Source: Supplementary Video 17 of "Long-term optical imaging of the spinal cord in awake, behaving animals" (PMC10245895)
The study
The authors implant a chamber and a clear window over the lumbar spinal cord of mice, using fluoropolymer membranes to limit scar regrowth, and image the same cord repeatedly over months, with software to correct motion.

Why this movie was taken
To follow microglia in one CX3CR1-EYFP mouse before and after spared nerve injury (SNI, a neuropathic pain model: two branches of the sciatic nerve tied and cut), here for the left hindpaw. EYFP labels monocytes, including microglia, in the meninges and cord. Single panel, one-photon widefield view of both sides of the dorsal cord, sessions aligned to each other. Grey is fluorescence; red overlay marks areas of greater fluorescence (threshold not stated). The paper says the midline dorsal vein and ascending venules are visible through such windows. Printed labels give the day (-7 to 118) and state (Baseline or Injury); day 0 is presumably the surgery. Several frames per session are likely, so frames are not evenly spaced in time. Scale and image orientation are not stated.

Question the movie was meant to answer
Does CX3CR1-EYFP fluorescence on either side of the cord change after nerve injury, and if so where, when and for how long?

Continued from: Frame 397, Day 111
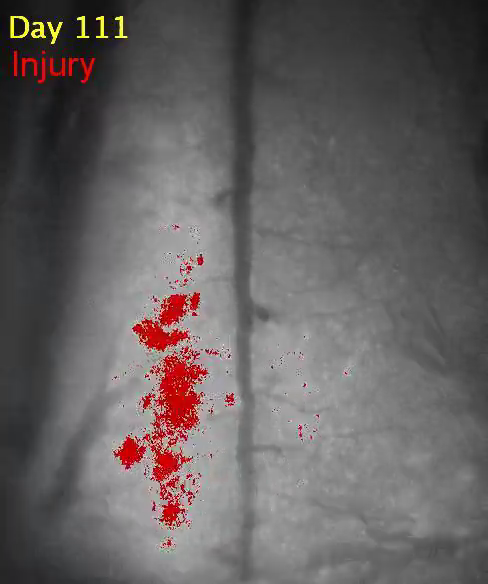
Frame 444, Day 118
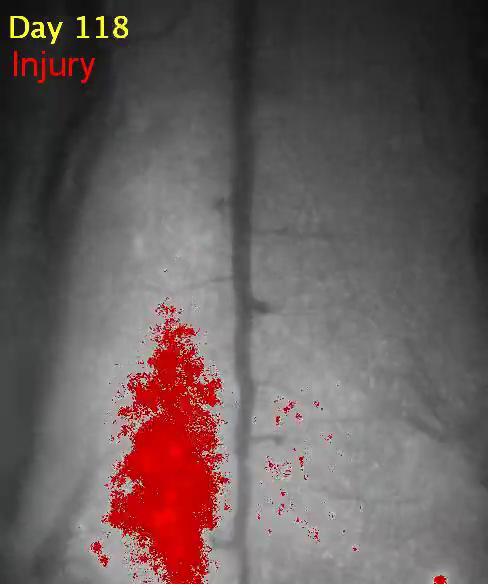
Microglia on the reacting side still sustain a one-sided reaction almost 17 weeks after injury, and the Day 111 weakness was not its resolution. Raised CX3CR1-EYFP signal rejoined into a strip by Day 112, narrowed on Day 113 and more so on Day 114, when it was as sparse as on Day 111, then nearly tripled in extent on Day 115, thinned again by Day 117 and is wide and intense by Day 118. Population turnover cannot explain such daily swings; a lasting excess of microglia or higher reporter expression probably underlies the recurring territory.

The end depleted on Day 111 is now brightest, while the tapering end has shortened and the cord beyond it is darker. The lateral venule has almost disappeared and fine vessels are blurred, so altered focus, tilt or overlying tissue probably redistributed and broadened the signal.

A compact lobe near the midline recurred from Day 113 to Day 117 but is no longer distinct, perhaps a temporary macrophage or microglial cluster. The opposite side gained a patch on Day 115, then returned to scattered foci, so a lasting bilateral reaction remains unproven.

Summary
Microglia survey the healthy cord. After a peripheral nerve is cut, signals from injured sensory neurons, including CSF1 in other work, make dorsal horn microglia on the same side multiply and enlarge. At baseline no region showed raised CX3CR1-EYFP signal, and the Day 2 focus was no larger than baseline specks. A one-sided strip appeared by Day 3 and became a continuous territory by Day 4; its widest single session was Day 14. The strip then weakened (Days 34, 45, 63–65, 94, 102–103, 111, 114) and rebounded (Days 49, 76–79, 95–100, 104, 115, 118) repeatedly in much the same place.

Microglia cannot be cleared and replaced within a day. Most swings come with changes in brightness of the opposite side too, so session light, focus or cord position probably explain most of them. The lasting territory probably reflects extra microglia, higher reporter expression or both, with some contribution from meningeal macrophages possible. Individual cells were not resolved, so the movie cannot separate these.

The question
The movie answers partly. Fluorescence clearly rises on one side, in a strip between the midline vein and the lateral venule: regional by Day 3, strong by Day 4 and still present on Day 118, so its end was not recorded. This is probably the injured left side: orientation is not stated, but in another recording from the same study, heat to the right hindpaw brightened the other side of the image in nearly every session. Days -7, 32, 100 and 118 show the contrast; Day 65 shows how weak a session can look.

The strip's displayed brightness relative to the opposite side rose from about 1.05-fold at baseline to about 1.45-fold in the first two weeks, then settled near 1.2-fold from about Day 38. Relative to cord beyond its tapering end, however, the strip stayed level, while the opposite side gained. A partial fading of the reaction, a slow rise on the opposite side, or a changing pattern of light would each fit. One animal, no sham control and an unstated threshold prevent a reliable time course of strength.

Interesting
First, the reacting microglia keep a long strip that tapers toward one end, in a nearly fixed place for months. This could map where the cut tibial and common peroneal axons terminate; in other work, dorsal horn microgliosis is confined to the territory of the injured afferents (PMC12071663). I am moderately confident; labelling those axons and staining the same cord for IBA1 would test it.

Second, foci recur on the opposite side in one band beside the midline. They appear on Days 14, 24 and 27, return from Day 77, and are most extensive on Days 99–100. They could be a weak bilateral reaction, or ordinary tissue lifted over threshold in bright sessions. My confidence in a reaction is low; sham-operated mice, brightness calibration and microglial counts on both sides would decide.

Third, some compact foci change independently of the strip. One beside the midline vein appeared by Day 43 and was gone by Day 49 as the strip strengthened. These may be meningeal or perivascular macrophage clusters, though surface material is possible. My confidence is low to moderate; two-photon depth imaging with CD206 and P2RY12 staining would identify them.

